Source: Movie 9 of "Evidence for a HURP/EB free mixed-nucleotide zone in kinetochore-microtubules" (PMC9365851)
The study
The authors film HURP, a protein that binds kinetochore-fibres (the microtubule bundles attached to kinetochores), in human cells during metaphase, and test what determines where it binds, including the nucleotide state of tubulin.

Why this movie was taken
It compares living metaphase hTERT-RPE1 cells expressing RFP-tagged wild-type α-tubulin (left column) or the E254A mutant, which cannot hydrolyse GTP (three columns to the right). A widening wedge sits above the E254A columns; it probably marks increasing mutant expression, as in the companion Movie 8, but this is not stated for this movie. Top row: RFP-α-tubulin (magenta) with HaloTag-CENP-A (yellow, kinetochores). Bottom row: the same cells with endogenously tagged EGFP-HURP (green) and HaloTag-CENP-A (yellow). Each frame is a Z-projection of 5 planes, 0.5 µm apart; one frame every 5 s for 3 min. Scale bars probably 5 µm, as in the matching figure.

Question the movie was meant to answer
Does tubulin that cannot hydrolyse GTP change the spindle, the kinetochore movements, or the amount and location of HURP, and if so how?

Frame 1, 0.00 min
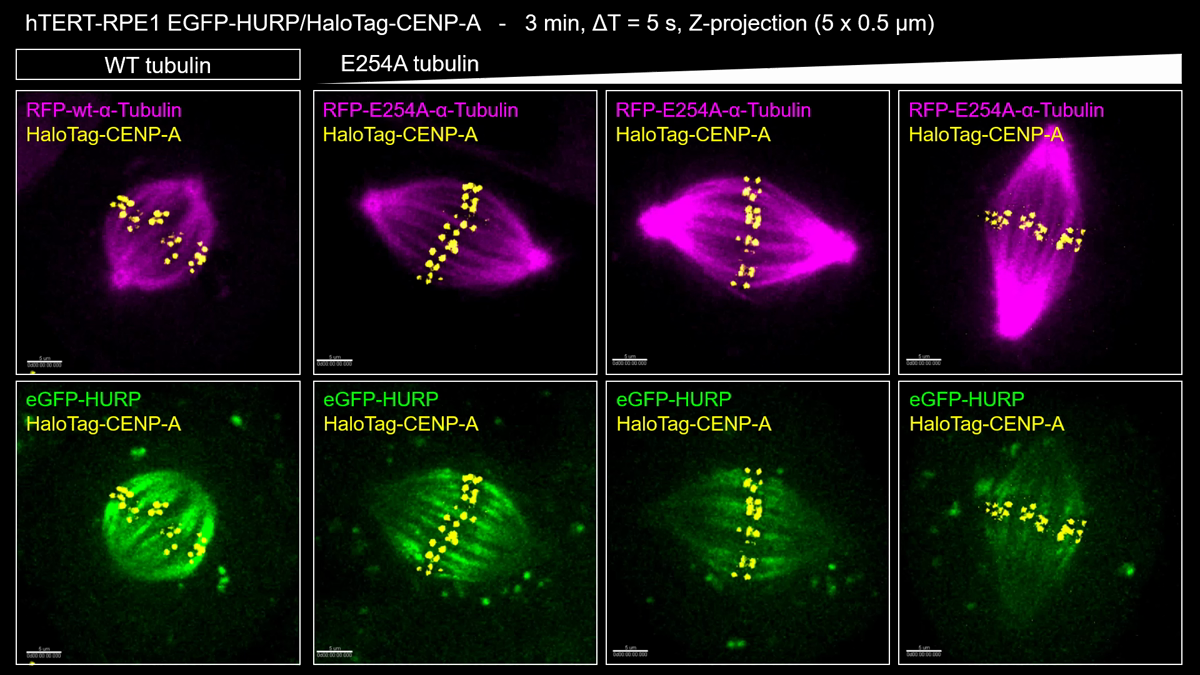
These human cells are in metaphase, when bundled k-fibre microtubules tie each sister kinetochore (marked by CENP-A) to one of two poles. The dynamic plus ends sit in the kinetochores, growing and shrinking so that chromosomes oscillate. Tubulin joins an end carrying GTP and hydrolyses it soon after, leaving a GDP lattice behind a GTP-rich tip. α-tubulin E254 catalyses hydrolysis of the GTP on the neighbouring β-tubulin; microtubules of purified E254A tubulin are stable, with an expanded lattice that binds EB proteins strongly (PMC8764682). The experiment asks whether HURP reads that difference, and whether kinetochores can still move.

All four cells are bipolar with kinetochores at the equator, so the mutant spindles have still achieved alignment. The wild-type spindle is compact (about 17 µm) and HURP strongly coats fibres on both sides of the plate. The E254A spindles are longer, about 25, 26 and 28 µm, with tapered poles. RFP-tubulin is densest at the poles of all four, as expected where fibres converge.

HURP is lower in the first mutant although its RFP resembles the wild type's, and lower again in the middle and last cells, which are similarly bright in RFP. RFP reports tagged tubulin, not microtubule number, so it cannot show how much lattice HURP has to bind. Poorer binding to a GTP-like lattice would fit, but different HURP levels between cells remain possible. In every cell HURP falls to half within about 6-7 µm of the plate. That range nearly fills a wild-type half-spindle but leaves the far poles of the long mutant spindles bare, so the bare poles need not reflect the nucleotide. Kinetochore movement cannot be judged yet.

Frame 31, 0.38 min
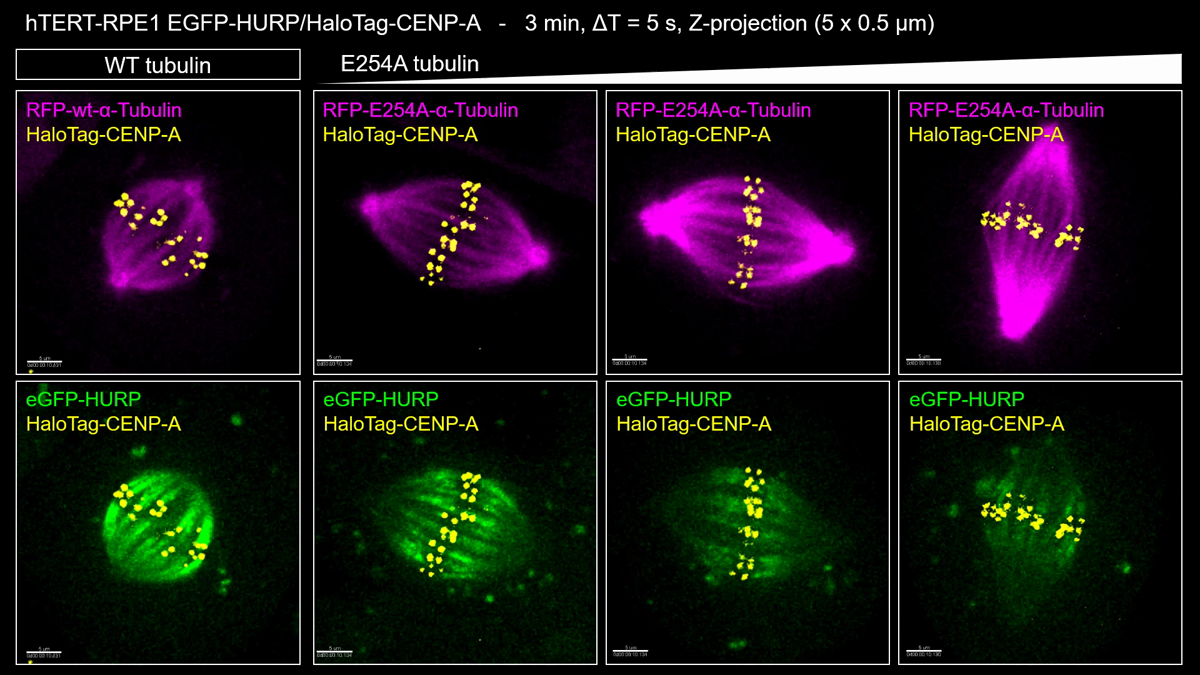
The spindles hold their metaphase state. The panel clocks show that only about 10 s passed, because the opening image was held still. At the 1-2 µm/min typical of human kinetochores, a sister pair would travel only about 0.2-0.3 µm in that time.

CENP-A spots make small local adjustments and stay on the plate: about 0.4 µm along the spindle axis in the wild-type cell and 0.2-0.3 µm in the mutants, little more than they shift sideways. In the last E254A cell, faint CENP-A spots emerge just poleward of the middle cluster, but a kinetochore entering the shallow imaged volume would look the same. These small shifts are compatible with k-fibre plus ends still gaining and losing tubulin in the mutants, but they don't yet show a directed run or a reversal, so oscillations can't be compared.

Pole positions and spindle lengths are stable, so the long E254A spindles are not visibly elongating. HURP keeps the same ranking between cells and remains on the same fibre regions, although 10 s is too short to tell a maintained state from a momentary one.

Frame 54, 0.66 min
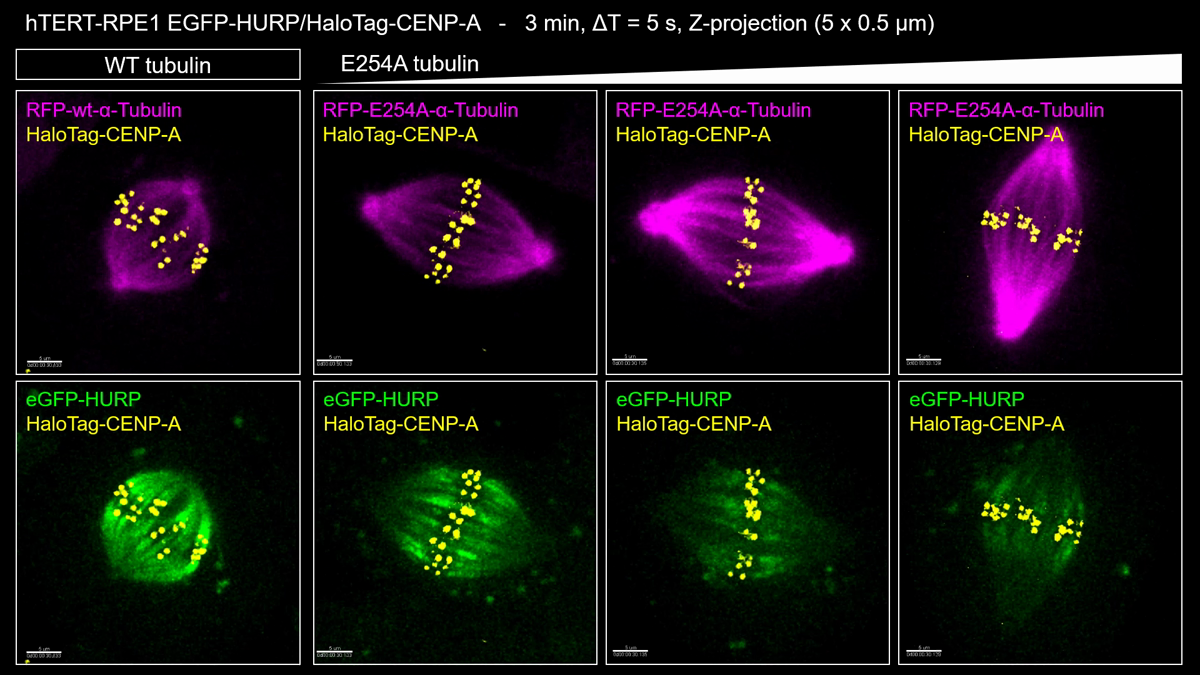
K-fibre plus ends are already moving kinetochores in the wild-type and lowest-E254A cells, by about 0.5-0.6 µm along the spindle axis over these 20 s (panel clocks now near 30 s). The two cells with more RFP-E254A shift theirs by only 0.2-0.3 µm. In the wild-type cell, CENP-A clusters loosen and the plate deepens along the axis while the poles barely move. This is probably sister pairs being carried as their plus ends grow and shrink, though some extra spots may have entered the shallow imaged volume. HURP stays on the half-spindle fibres as their pattern changes, consistent with fibres moving or tilting through that volume.

In the lowest-E254A cell individual kinetochores move while the plate as a whole stays narrow, since their shifts are not coordinated. In the other two mutants they only jiggle, and the middle mutant has the narrowest plate. Stabilised plus ends that switch less often could explain this, but 20 s is shorter than a typical oscillation half-cycle, so damping is not yet shown. The mutant spindles keep their length and tubulin-rich poles, and HURP remains graded between the cells.

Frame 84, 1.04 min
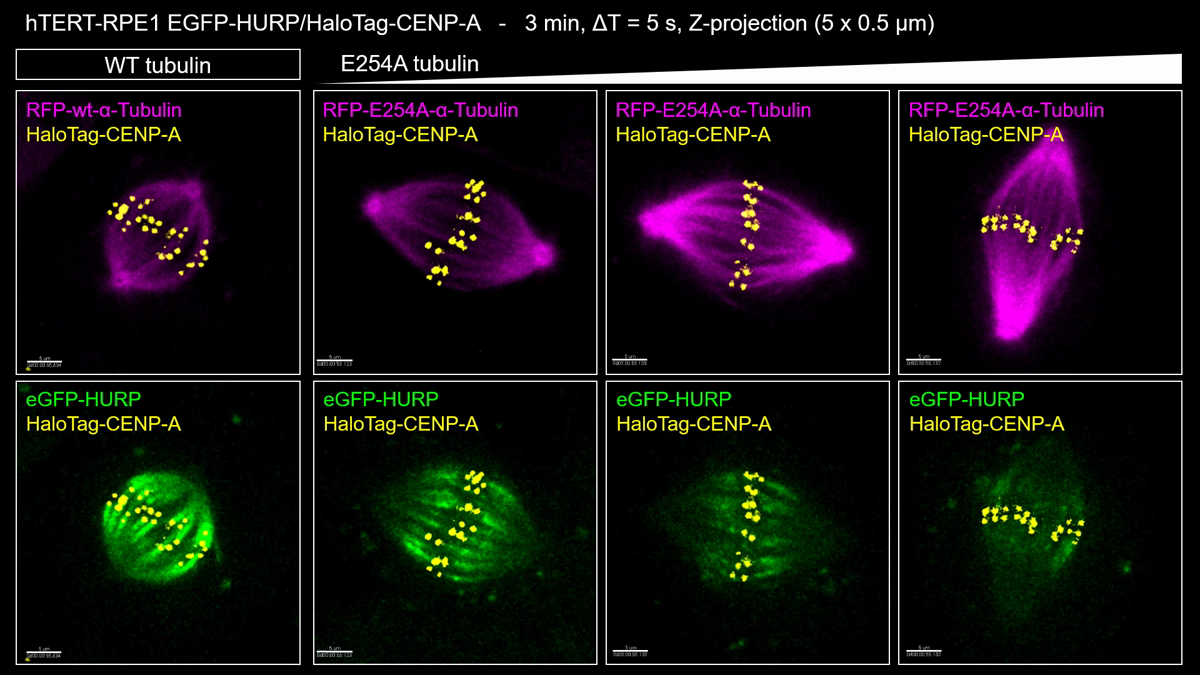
Kinetochores in the wild-type and lowest-E254A cells are now being carried well along the spindle axis (about 1.2 and 0.8 µm on average over 25 s by the panel clocks), while the two cells with the brightest RFP-E254A stay quieter (0.2-0.3 µm, no more than sideways jitter or barely above it). Individual wild-type kinetochores travel up to 2 µm, yet their overlapping runs briefly draw the loosened CENP-A groups into a more continuous band, as expected if fibre ends grow and shrink independently. In the first mutant cell, the nearly straight plate becomes stepped and breaks into separate clusters, because some kinetochores move toward one pole while others move toward the opposite pole. In the two brighter mutants, spots rearrange within a narrow plate.

This fits a dose effect: a few non-hydrolysing subunits may still let plus ends switch, whereas more would suppress shrinkage. One cell per level and possible movement through the imaged volume keep that tentative.

HURP streaks shift within the half-spindles, but their graded intensity and the long mutant spindles persist, so HURP binding is not recovering.

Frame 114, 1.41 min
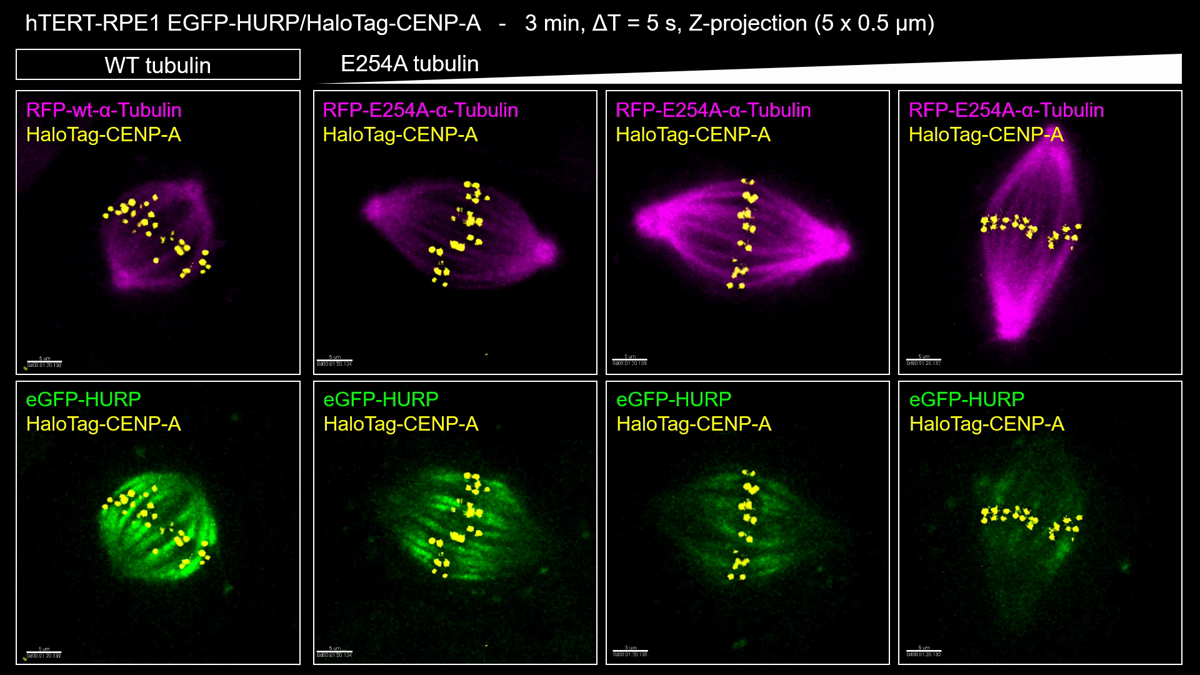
The plus ends of k-fibres in the wild-type and lowest-E254A cells keep repositioning their kinetochores along the spindle axis, while the two high-E254A cells barely let theirs drift. Over about 25 s (panel clocks now near 80 s), wild-type kinetochores shift by about 1 µm on average and some have turned back on their earlier course. Those in the first mutant shift about half as far, and its plate stays stepped as the central cluster moves. In the last mutant, sister kinetochores in the larger group hold two nearly parallel rows a little over 1 µm apart, so these pairs remain bioriented with little change in stretch. Its smaller group begins a slow slide of a few tenths of a micrometre toward the narrower pole.

RPE1 metaphase oscillations have a period of about 84 s, so they reverse roughly every 40 s (PMC12935310). This persistent quiet now favours damped movement more than the earlier short intervals could. Plus ends that rarely switch to shrinkage would explain it, but reduced HURP could also contribute, since HURP itself influences k-fibre dynamics.

Spindle lengths and the HURP ranking hold. HURP streaks in the middle mutant change only modestly, which fibre movement or bleaching could explain.

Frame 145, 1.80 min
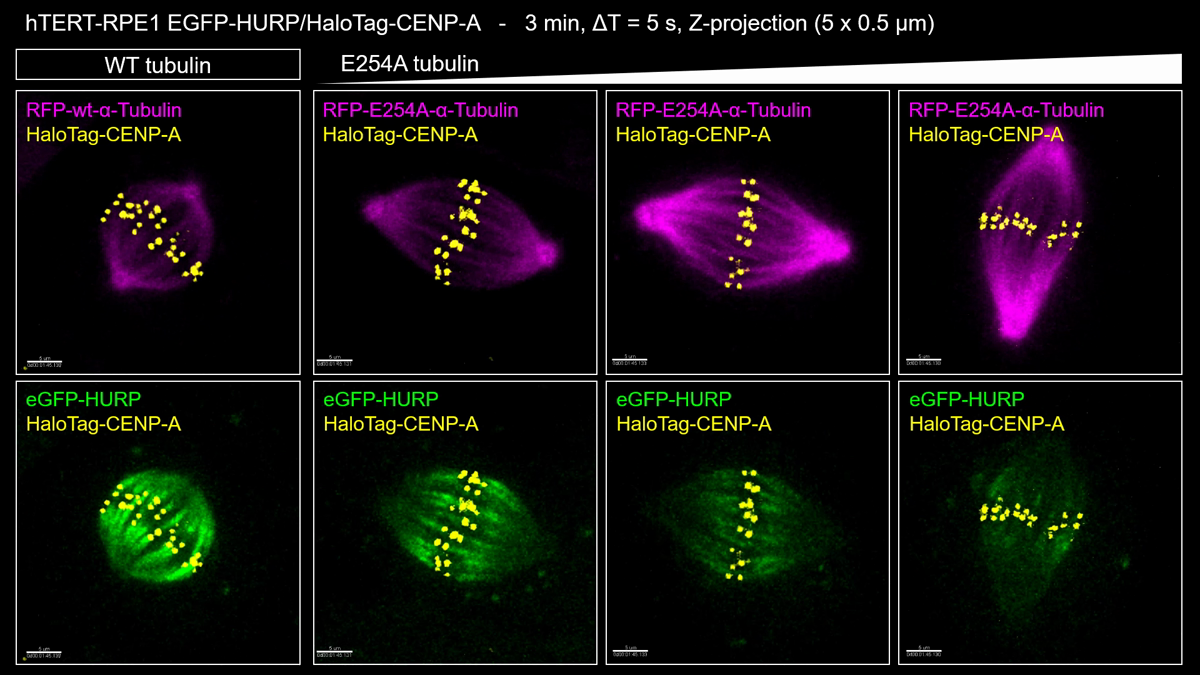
Kinetochores in the wild-type and lowest-E254A cells are again being repositioned along the spindle axis, while the middle mutant holds its own almost in place (panel clocks now near 105 s). The wild-type cell draws its scattered CENP-A groups into a tighter diagonal band, most clearly in one half of the plate. The first mutant's separate clusters close up into a nearly continuous slanted plate. Both changes build over several frames, as expected if k-fibre plus ends alternately grow and shrink.

In the middle mutant, sister pairs stay aligned with the spindle axis at nearly constant spacing. In the last, the gap between the two kinetochore groups persists and the larger group stays put. The smaller group completes a slow slide of about half a micrometre toward the narrower pole, with sisters moving together. That may be sluggish plus-end growth and shrinkage, or a slight local tilt of the spindle; fainter spots among it could reflect movement in depth. The quiet of most kinetochores now outlasts a typical full oscillation, which strengthens the case for damping at high E254A, though not all RPE1 kinetochores oscillate strongly (PMC12935310).

Spindle lengths and the HURP ranking remain unchanged.

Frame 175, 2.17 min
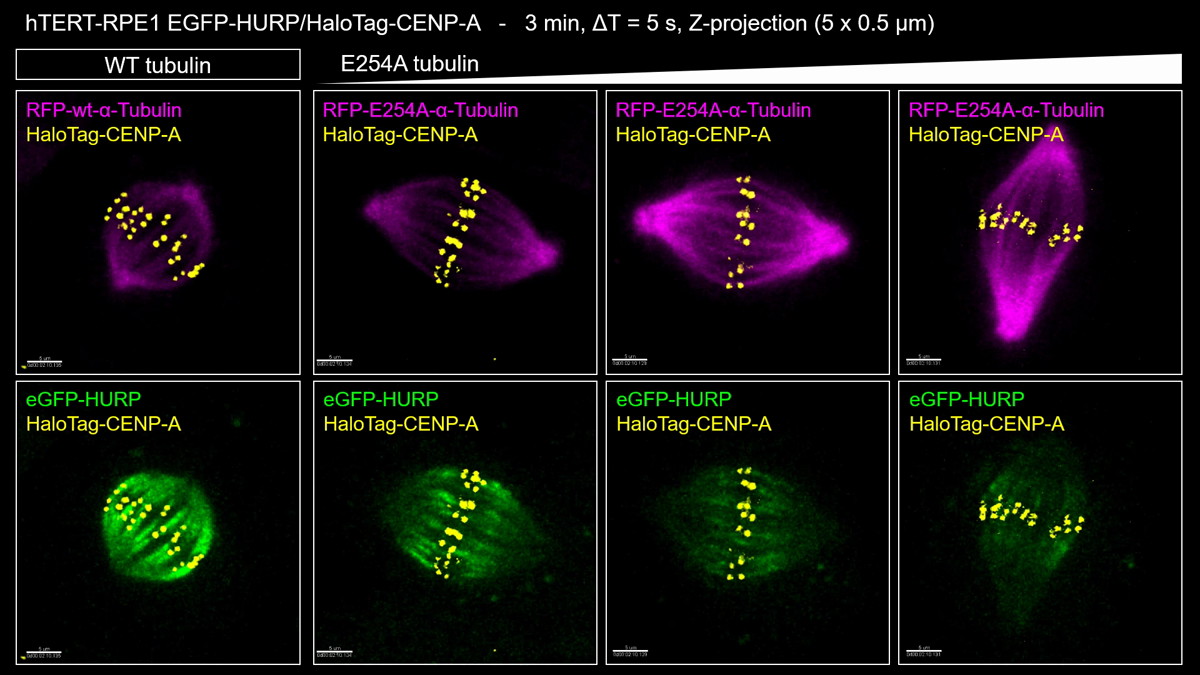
Kinetochores in the wild-type and lowest-E254A cells continue to be repositioned over about 25 s (panel clocks now near 130 s), by about 0.9 and 0.7 µm along the spindle axis. The wild-type cell loosens one half of its CENP-A band again, undoing part of the earlier tightening, while the other half stays more linear. That back-and-forth fits sister pairs moving independently as their k-fibre plus ends switch between growth and shrinkage. The first mutant straightens its plate further, and its crowded middle group resolves into separate compact clusters.

In the middle mutant, sister pairs shift only slightly. In the last, the smaller CENP-A group drifts back by about half a micrometre, reversing its earlier slide, while the larger group hardly moves. Some fibres at high E254A may therefore still change length slowly and over short distances, unless that side of the spindle simply tilted.

Spindle lengths and the HURP ranking persist. HURP and mobility do not fall strictly together: the middle mutant has somewhat more HURP than the last, yet its kinetochores are at least as quiet. The movie still cannot tell whether stabilised microtubules alone, or also the loss of HURP, quiets the kinetochores.

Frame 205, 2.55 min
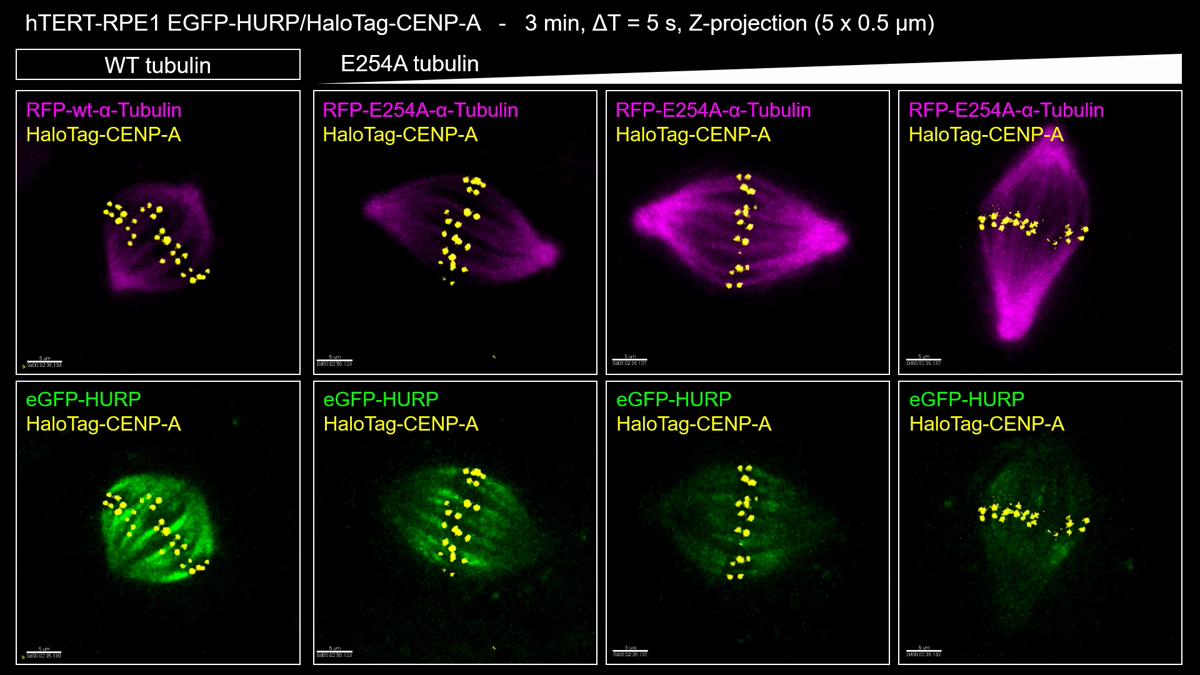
The k-fibre plus ends in the lowest-E254A cell have reversed the recent tidying of its plate. Over about 25 s (panel clocks now near 155 s), its nearly straight plate becomes stepped again: the cluster at one edge stays put, a gap opens beside it, and the neighbouring CENP-A spots spread along the spindle axis. Loosening, closing and loosening again within one movie is good evidence that these ends still switch between growth and shrinkage despite some mutant tubulin. Wild-type kinetochores move further still, about 1 µm on average, and regroup into a bent band that is about as deep overall as before, so many pairs have swapped positions along the axis without widening the plate.

In the middle mutant, sister pairs keep their places and spacing. In the last, the smaller CENP-A group fragments once more and faint spots partly fill the gap toward the larger group. No pair runs toward a pole during this interval, so movement in depth or along the plate is the likelier reason for the fragmentation.

Spindle lengths hold. HURP looks slightly weaker in the mutants, which bleaching could explain, and its ranking persists.

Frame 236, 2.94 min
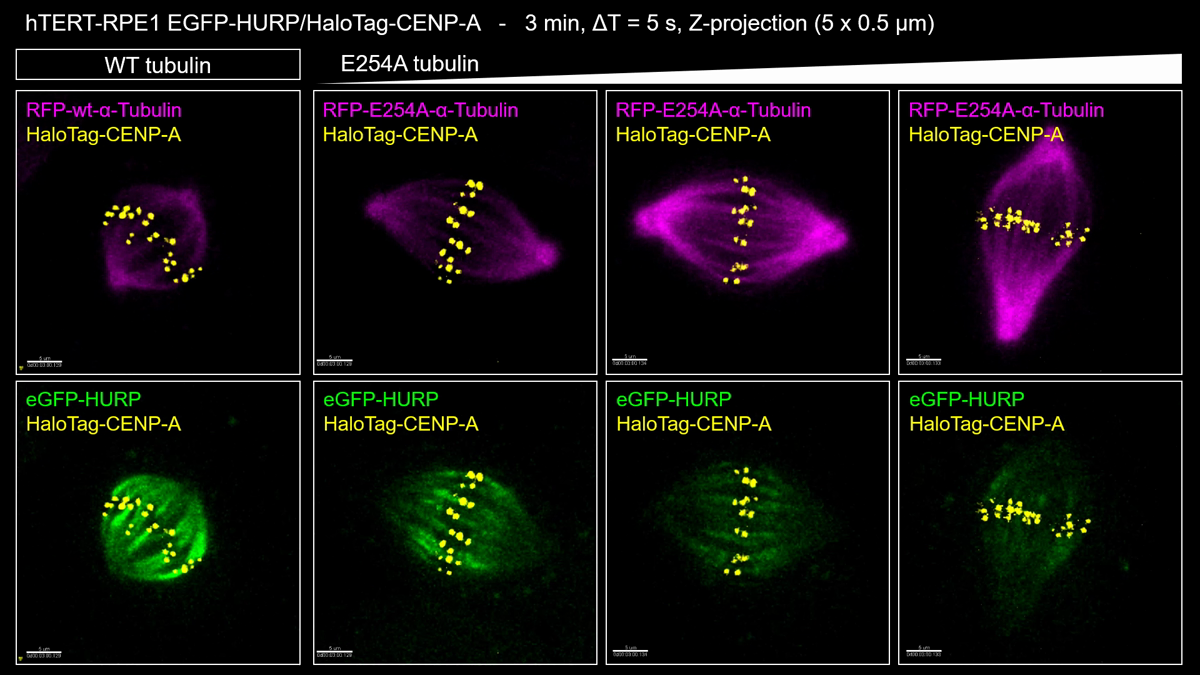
The k-fibre plus ends in the lowest-E254A cell have swung their kinetochores back again, closing the gap beside the edge cluster and restoring a nearly continuous slanted plate over about 25 s (panel clocks near 180 s). Together with the previous loosening, this supports alternating growth and shrinkage. Wild-type kinetochores also rearrange: the bent band opens into a row in one half and a steeper group in the other, joined by a few scattered sisters.

In the middle mutant, sister pairs keep their alignment, with only the edge cluster breaking up slightly. In the last, the larger CENP-A group still forms two rows and the smaller one spreads locally, with no poleward run.

Some HURP streaks in the lowest-E254A cell stand out again as fibres move through the imaged volume, but none of the mutants regains HURP overall. Their spindle signal stays on the slow decline seen through the movie, and HURP-channel spots away from the spindle have faded too, so bleaching is the simplest explanation. Spindle lengths and the HURP ranking persist to the end, and no cell enters anaphase. The movie links high E254A to long spindles, low HURP and quiet kinetochores, but one cell per level cannot establish cause.

